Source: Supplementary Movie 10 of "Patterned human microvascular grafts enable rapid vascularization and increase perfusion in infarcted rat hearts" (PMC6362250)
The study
The authors build collagen constructs with endothelial cells derived from human embryonic stem cells (RUES2 line). They compare constructs in which vessels only self-assemble in the gel (SA) with constructs that also have a moulded, endothelial-lined, perfusable channel network (µV+SA), in culture and after implantation on rat hearts.

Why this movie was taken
It shows a µV+SA cardiac construct after 4 days of culture, before implantation; Supplementary Movie 9 is the SA counterpart. The bulk collagen holds stem cell-derived cardiomyocytes, endothelial cells and human bone marrow stromal cells (HS-27a), seeded 4:1:1. Endothelial cells also line the channels, cultured under gravity-driven flow. Single panel, apparently transmitted light, with no visible fluorescent marker; the cells are described as noncolored, so cell types are not told apart by colour. No clock, scale bar or labels are visible in the frames supplied; frame interval and magnification are not given. Nothing in the frames marks where the channels are.

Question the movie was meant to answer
What, if anything, does the tissue in this construct do in culture before implantation, and where in the field?

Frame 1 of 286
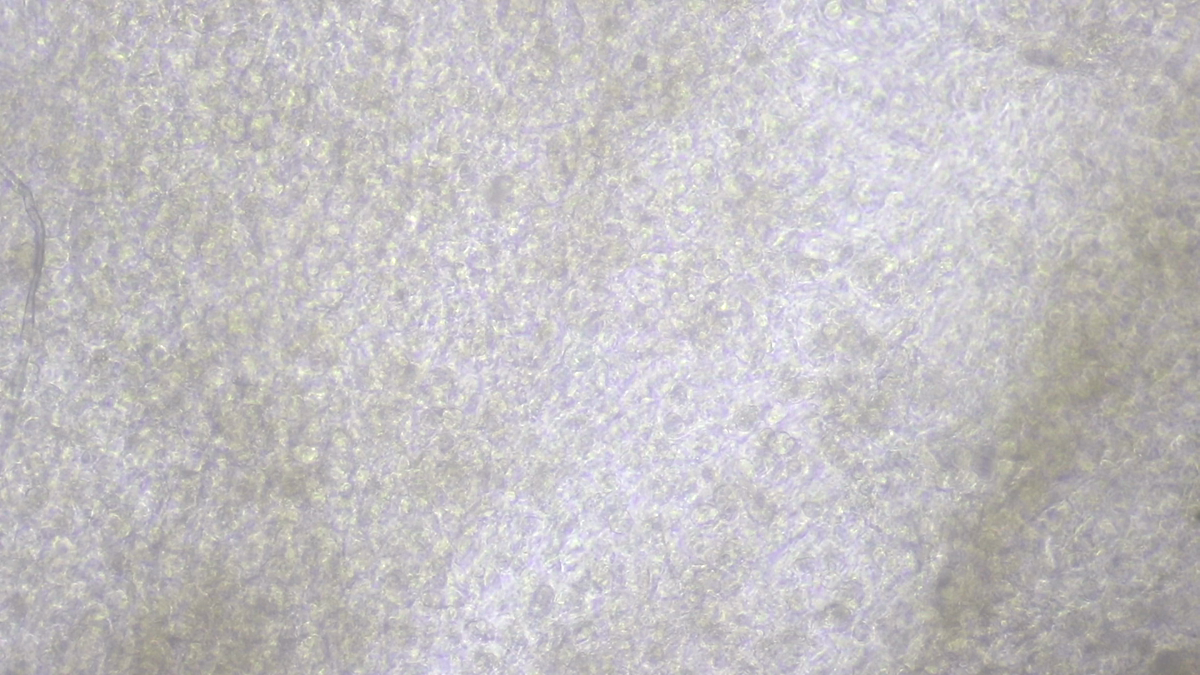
This construct is a small piece of engineered human heart muscle. Cardiomyocytes, the majority at seeding, share a collagen gel with endothelial cells, which can assemble into vessel-like cords, and stromal cells, which typically support those vessels and remodel the matrix. A second endothelial population lines the perfused channels, where flow brings oxygen and nutrients closer to the muscle. In other stem cell-derived heart tissue, cardiomyocytes fire spontaneously; each action potential admits calcium, which releases more from internal stores and drives the sarcomeres to shorten. Gap junctions pass the excitation on, so neighbours can beat together and pull on the shared collagen. The movie tests whether such activity exists after four days, and whether it is local or tissue-wide.

For now, the cells fill the gel densely, as closely packed, rounded, refractile bodies with few obvious gaps, so contact between neighbours is plausible. Finer, elongated texture between them may be spread cells or collagen. The shaded band along one side could be thicker tissue, a fold or a channel edge; unlabelled transmitted light cannot decide, nor identify cell types. The thin curved strand at the opposite edge is probably a fibre or a gel crease. One still cannot show contraction, so whether this tissue beats remains open.

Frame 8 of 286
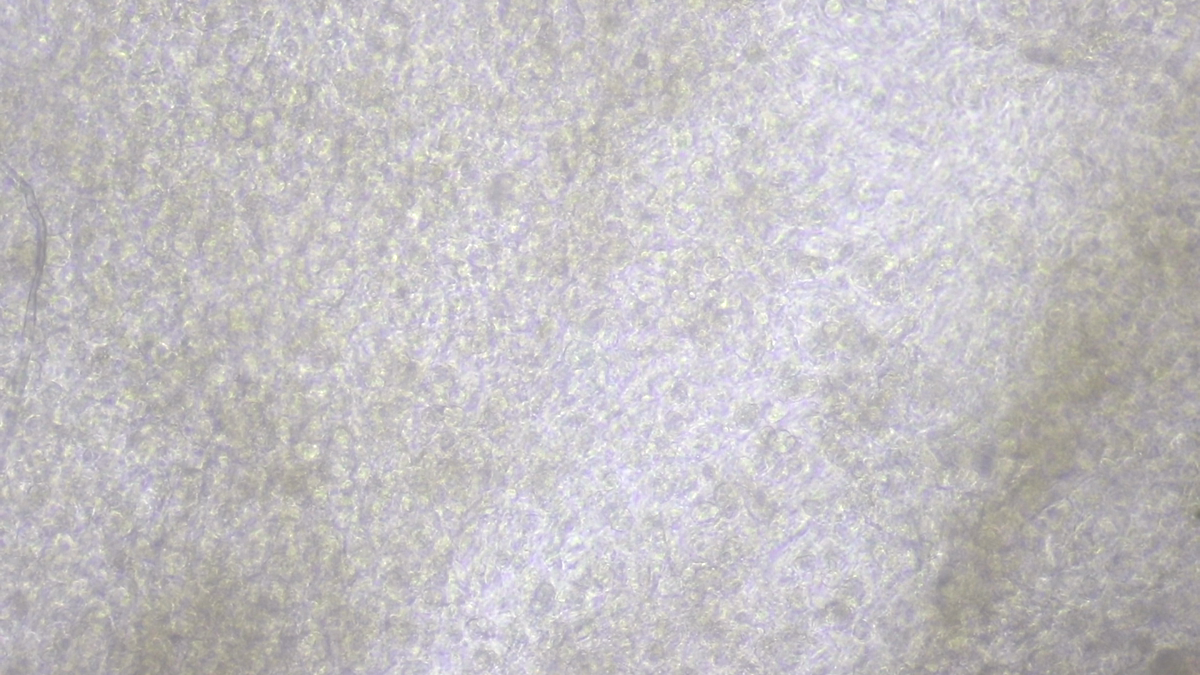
The tissue begins a beat. Over about four frames, cells across the whole field are drawn together in one direction, roughly parallel to the edge strand, while the strand side and the shaded side also start to converge. The strand, the rounded cells beside it, the centre and the shaded band all move, by up to about a seventh of a rounded cell's width, and the tissue between strand and band is already about 0.16% shorter.

Convergence matters because a shifted dish would carry both sides the same way, whereas cardiomyocytes shortening in a shared gel pull them toward each other. In other stem cell-derived heart tissue, calcium entry and release drive such shortening and gap junctions recruit neighbours. The near-simultaneous start across the field fits that, although elastic collagen could also pass the pull to cells that are not contracting. Part of the motion is common to every cell, so some of the force probably comes from tissue outside the field.

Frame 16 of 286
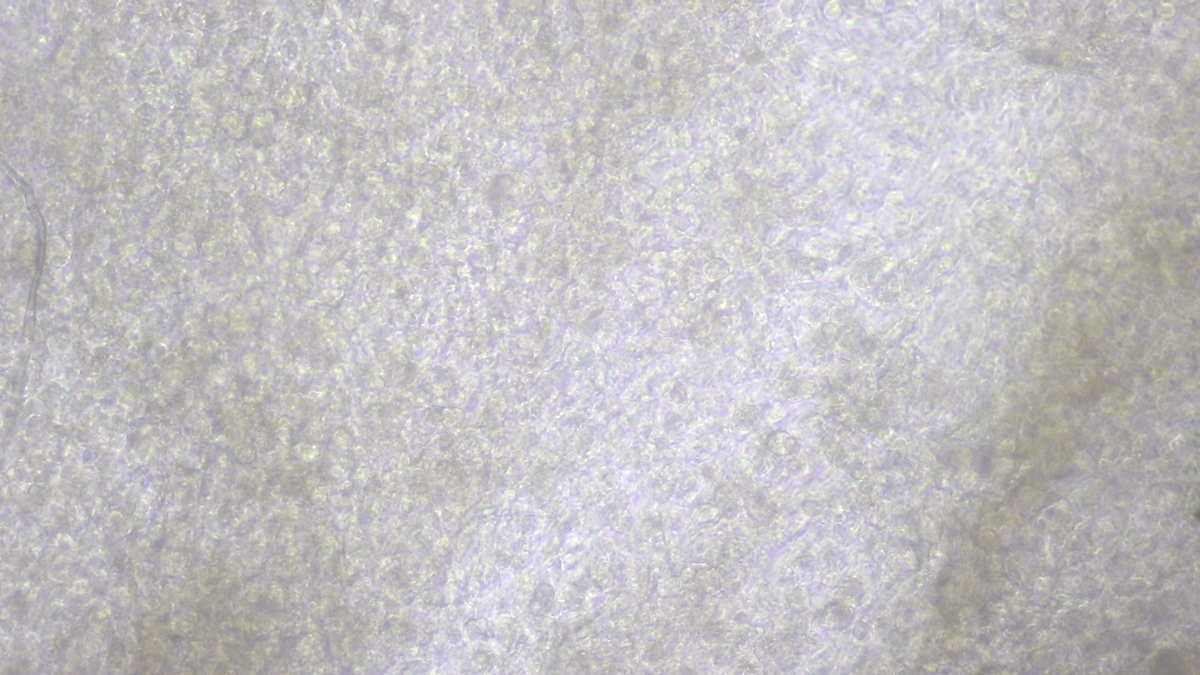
The tissue reaches the peak of its contraction near frames 12 to 13 and is already relaxing by frame 16. At the peak, the strand side and shaded side have been drawn about 0.33% closer together, and the cells near the strand are displaced by roughly a fifth of a rounded cell's width. The centre moves less and the shaded band least, but no part of the field stays still. By frame 16 the cells have returned roughly halfway.

The reversal identifies this as a twitch rather than slow collagen compaction by the stromal cells, which would not spring back. Relaxation in heart muscle follows calcium removal, which lets myosin release actin, and the stretched gel then probably helps return the cells. Shortening is strongest between the strand and the centre and weakest at the shaded band, so the shaded side may be stiffer, more firmly held or poorer in active cardiomyocytes; unlabelled light cannot say which.

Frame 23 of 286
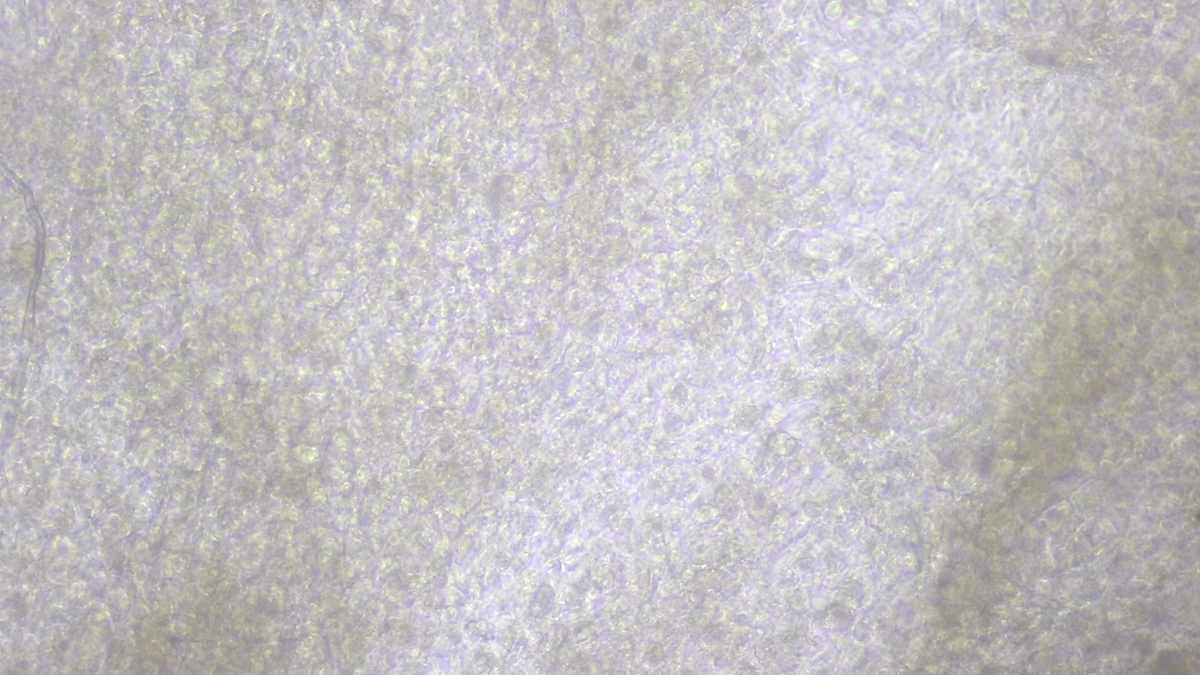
The tissue finishes relaxing. Cells over the whole field slide back toward their resting places, and by frame 23 the distance between the strand side and the shaded side has recovered to within a few hundredths of a percent. The strand, the rounded cells beside it and the landmarks of the shaded band all return together.

The beat is now complete: about eight frames from onset to peak shortening, then nine or ten to recover. In cardiomyocytes the slower return usually reflects the time needed to pump calcium back into stores or out of the cell, and here the elasticity of the collagen probably contributes. The near-complete recovery shows that this contraction stored its deformation elastically instead of tearing or permanently compacting the gel. Sarcomeres and calcium are not visible, so excitation is inferred from the mechanics alone.

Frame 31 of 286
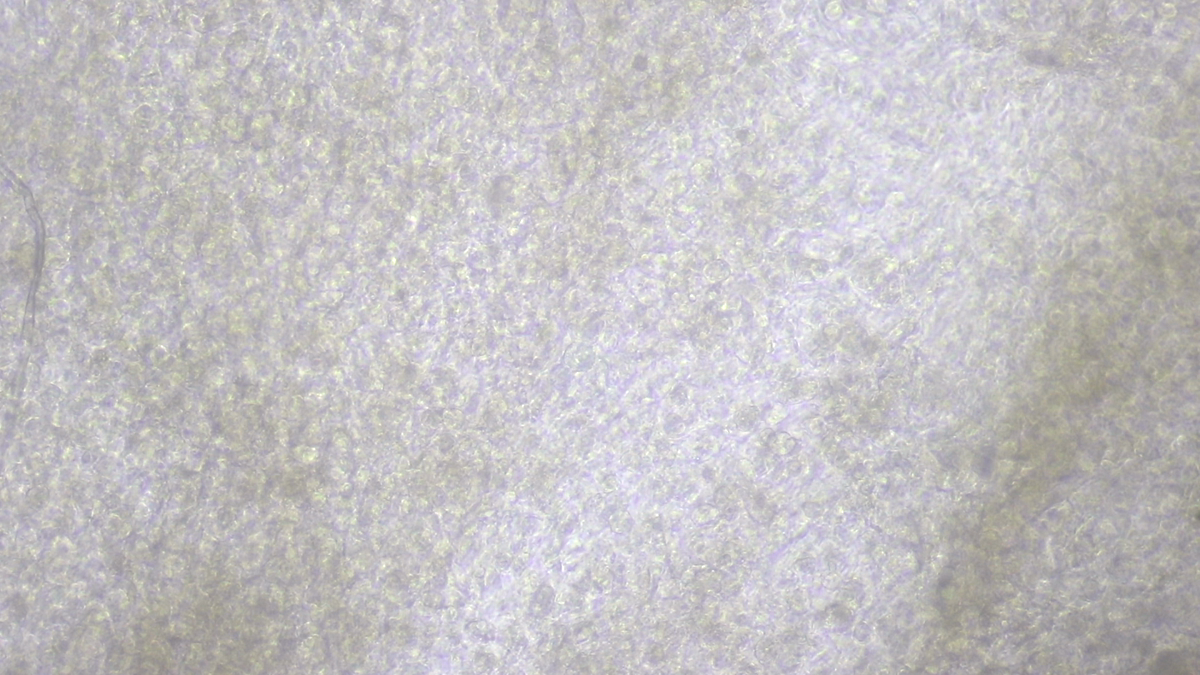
The tissue rests between beats. From frame 23 to 31 the cells in the centre, the edge strand and the shaded band keep their spacing, with no further shortening, and all lie close to where they were before the contraction.

This is the mechanical equivalent of diastole: sarcomeres bear little active tension, and the gel holds its resting shape. The pause therefore does not mean that the cardiomyocytes are inactive, since the same cells have just been moved through a full contraction and recoil. In other spontaneously active heart tissue, pacemaker-like cells slowly depolarise during this interval until they reach threshold; nothing in transmitted light reports that here. A single beat cannot establish a rhythm, and a stray external pull remains a weaker alternative for it, although the way the two sides converged argues for contraction within the tissue.

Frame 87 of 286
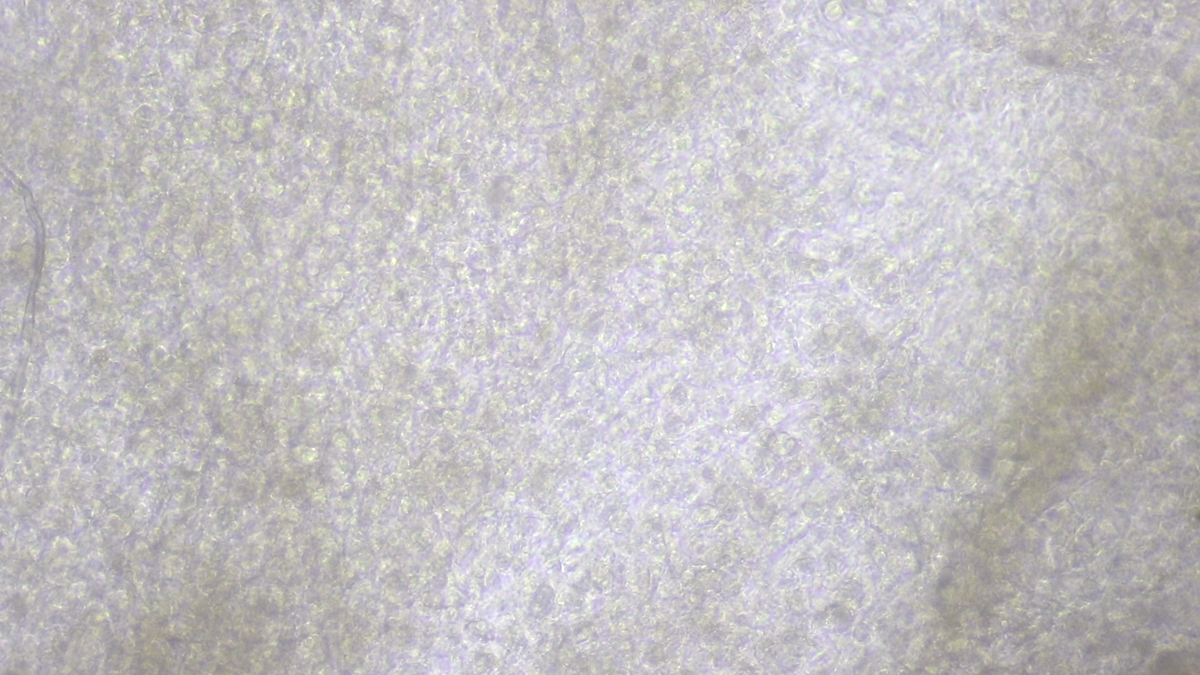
The construct beats spontaneously and in rhythm. Two more contractions cross the whole field, with peak shortening near frames 42 and 69, 29 and 27 frames apart counting from the first beat, and the tissue is relaxed again at frame 87. Each repeats the first: cells are pulled in the same direction, the strand side and shaded side converge by about 0.34%, and everything recoils.

Repetition at nearly constant amplitude suggests that much the same set of cardiomyocytes is recruited each time, probably by one dominant pacemaker with spread through gap junctions. Separate, uncoupled foci would be expected to drift out of step and produce patchy motion, which is not seen. The resting spacing is unchanged after each beat, so the contractions leave no measurable compaction over this interval. Coherent beating by day four is plausible for such tissue: in fibrin-based human engineered heart tissue it began 5 to 10 days after casting (PMC3197640), and collagen rings contracted after about three days of remodelling (PMC6946709).

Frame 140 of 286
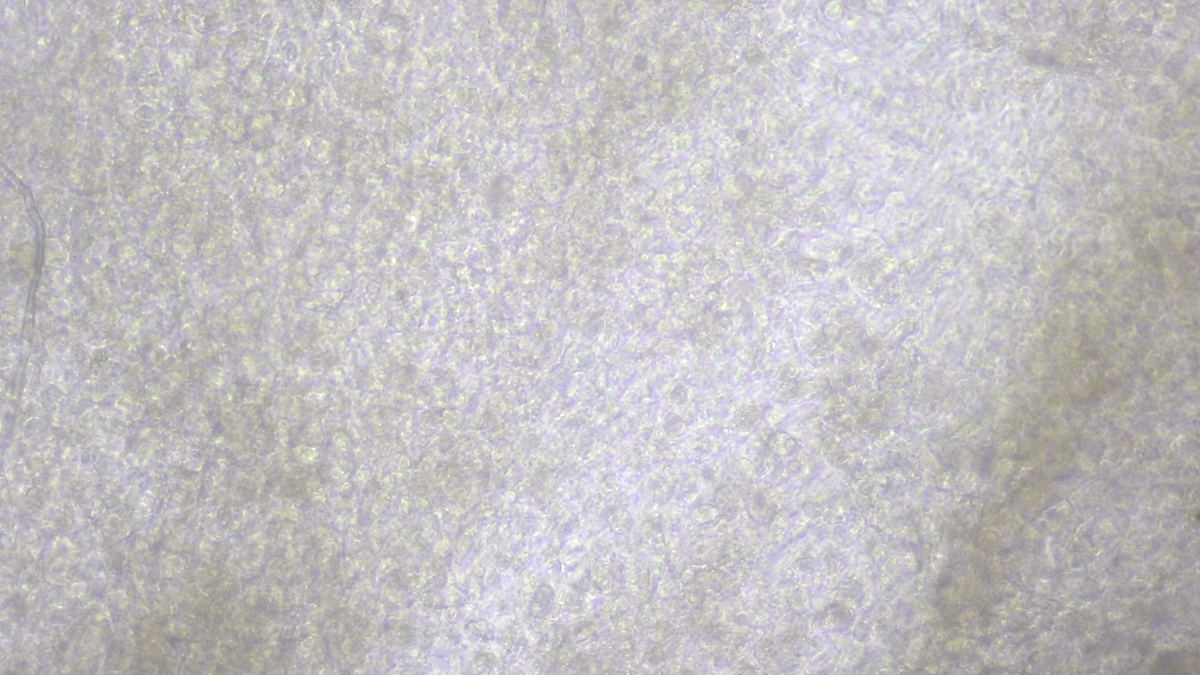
The tissue keeps its rhythm through two further beats, with peak shortening near frames 99 and 129, both 30 frames after the one before. By frame 140 it has relaxed. The cells beside the edge strand make the largest excursion, the centre an intermediate one and the shaded band the smallest, as in earlier beats.

This repeated pattern says something about the mechanics. The tissue between the strand and the centre shortens most, while the whole field is also carried parallel to the strand, so active muscle here and muscle outside the field probably pull together. Many cells look rounded, yet the gel still deforms coherently; either enough spread cardiomyocytes lie among or below them, or rounded cells are being carried passively. Contractile cells cannot be told from endothelial or stromal passengers without labels. Each recoil restores the resting spacing, so the shared matrix is behaving elastically.

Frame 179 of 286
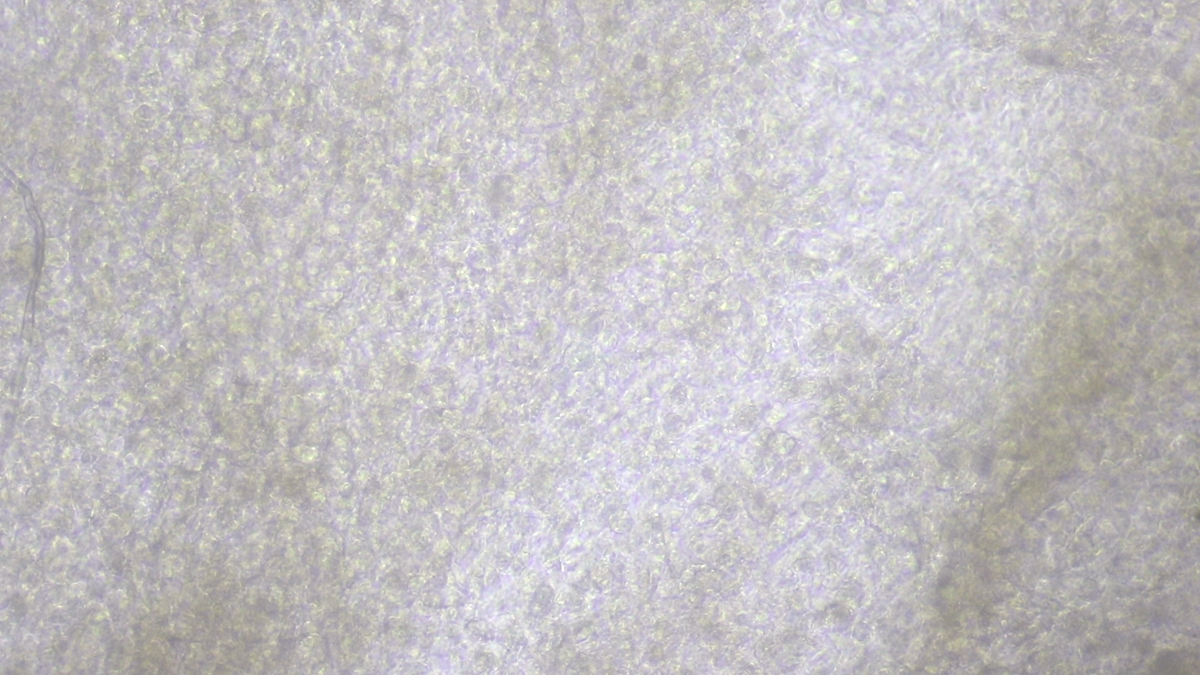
The tissue completes another full beat, with peak shortening near frame 159, again 30 frames after the last, and by frame 179 it lies at rest. Its cells return to the same neighbours: the brightest rounded cell below the strand, the strand itself and the shaded band all regain their resting arrangement.

The restored spacing is what elastic collagen and full relaxation should produce. Incomplete calcium removal would be expected to leave residual tension and a shorter resting tissue, and no such shift appears over this interval. The beat occupies about 18 of its 30 frames from onset to recovery, leaving a clear pause in which the tissue is fully lengthened. That argues against contracture, fibrillation-like disorder or progressive failure of the gel. Slow collagen remodelling by the stromal cells would be too gradual to detect here.

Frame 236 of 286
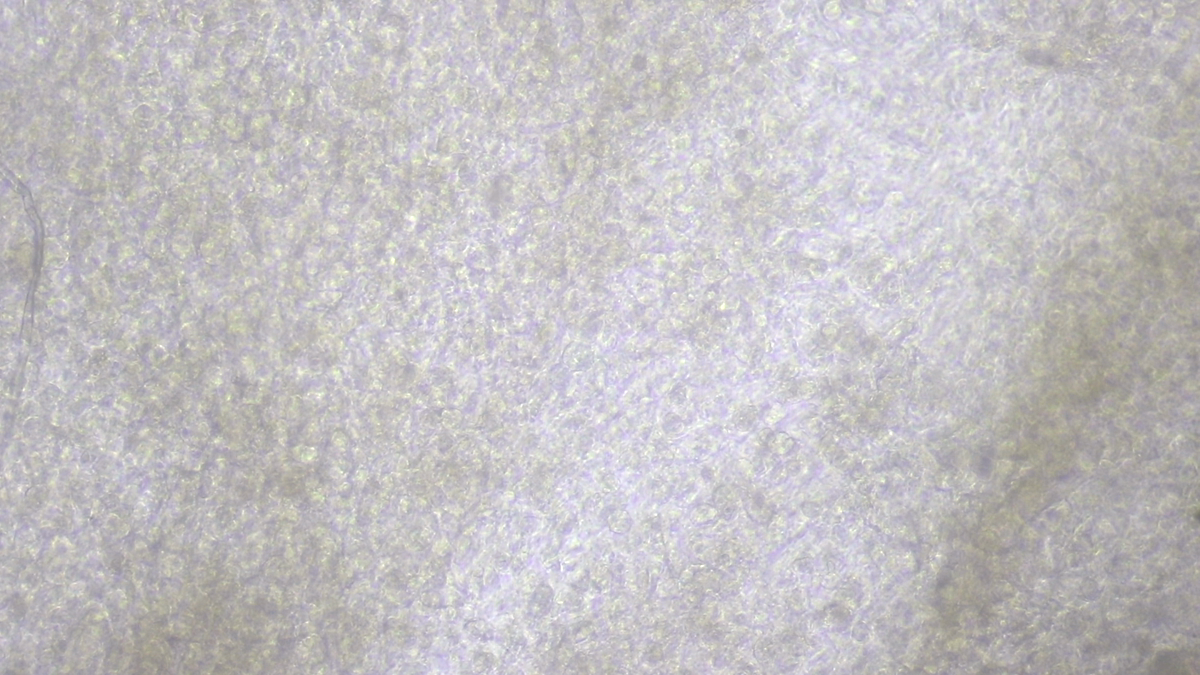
The tissue beats twice more, with peak shortening near frames 189 and 219, each 30 frames after the last, and rests again at frame 236. The two sides converge by about 0.35% both times, so strength and rate hold steady after eight beats.

Within each beat the tissue is first stretched very slightly along the direction in which it is being pulled, and only then shortens along that direction too. This could mean that muscle beyond the field, on the side it moves toward, contracts a little earlier and tugs on the tissue seen here; uneven stiffness could give the same order. By frame 236 every region has shifted slightly by the same amount, without shortening, so that small shift is more likely movement of the dish or construct than a weak beat. No cells visibly swell, bleb or break up, which argues against acute structural damage but does not establish viability.

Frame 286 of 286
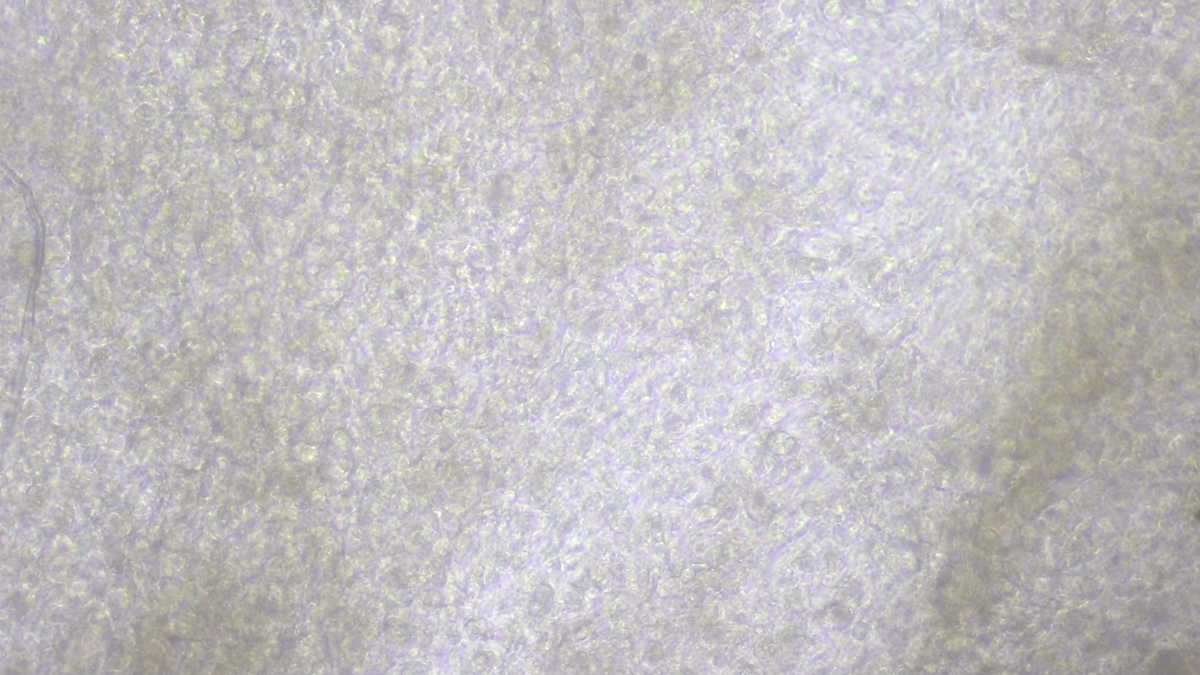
The tissue is still relaxing from its tenth beat when the movie ends. Peak shortening comes near frames 250 and 279, and at frame 286 about a third of the last contraction remains: the strand, the centre and the shaded band are all partway back to rest.

The beats occur throughout the field, so no isolated focus stands out. The strand side travels furthest and the shaded band least, and shortening is strongest between the strand and the centre, but the common pull shows that tissue outside the view also takes part. Ten contractions of similar size at about 30-frame intervals fit one coordinated spontaneous rhythm, probably carried by coupled cardiomyocytes and transmitted by collagen. Calcium or voltage imaging would be needed to find the pacemaker and separate active cells from passengers. Without a frame interval the rate cannot be given in beats per minute, and nothing here shows whether channel perfusion affects the beating.

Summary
This construct beats spontaneously, and the whole field takes part. Ten contractions reach peak shortening near frames 13, 42, 69, 99, 129, 159, 189, 219, 250 and 279, 27 to 31 frames apart. In each, cells are carried parallel to the edge strand by up to about a fifth of a rounded cell's width, while the strand side and the shaded side converge by 0.33 to 0.36%. The tissue takes about eight frames to shorten and nine to twelve to recoil, then rests. The last beat is still relaxing as the movie ends.

The likely cause is cardiomyocyte firing. In other heart tissue, calcium entry and release shorten the sarcomeres, gap junctions recruit neighbours, and calcium removal allows relaxation. Here the collagen springs back after every completed beat, with no measurable net compaction or loss of strength.

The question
The movie answers this well: before implantation the tissue contracts rhythmically, across the entire field. Movement is largest on the strand side and smallest beyond the shaded band; shortening is strongest between the strand and the centre. Converging sides rule out simple dish or stage movement; a small whole-field shift near frames 234 to 238 shows no such shortening. Directed displacement rules out focus change or video encoding as the cause. The movie cannot give beats per minute, the pacemaker site, which cells are active, or any effect of the channels.

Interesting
First, the beat is field-wide here, whereas in the SA construct of Supplementary Movie 9 movement centres on dense cell clusters. There, some clusters twitch before the main beat and much of the surrounding gel barely moves. The µV+SA tissue may be better coupled, or simply more evenly packed with cells. I am confident of the contrast between the two movies, but not of its cause: each is one field of one construct, perhaps at different magnifications. Calcium mapping of several constructs, with and without flow, would test it.

Second, the tissue is stretched slightly along the direction of pull before it shortens along it. This could mean that muscle outside the field contracts first, or that stiffness is uneven. I am fairly confident of the order, because it recurs in each beat, but not of its cause. Wider-field voltage mapping with displacement tracking would distinguish these.

Third, amplitude and interval stay nearly constant, and the resting length recovers each time. One dominant pacemaker, effective calcium clearance and elastic collagen would explain this. I am confident of the regularity and recovery, less so of the mechanism. Paired force and calcium recordings, with blebbistatin to block myosin, would test it.

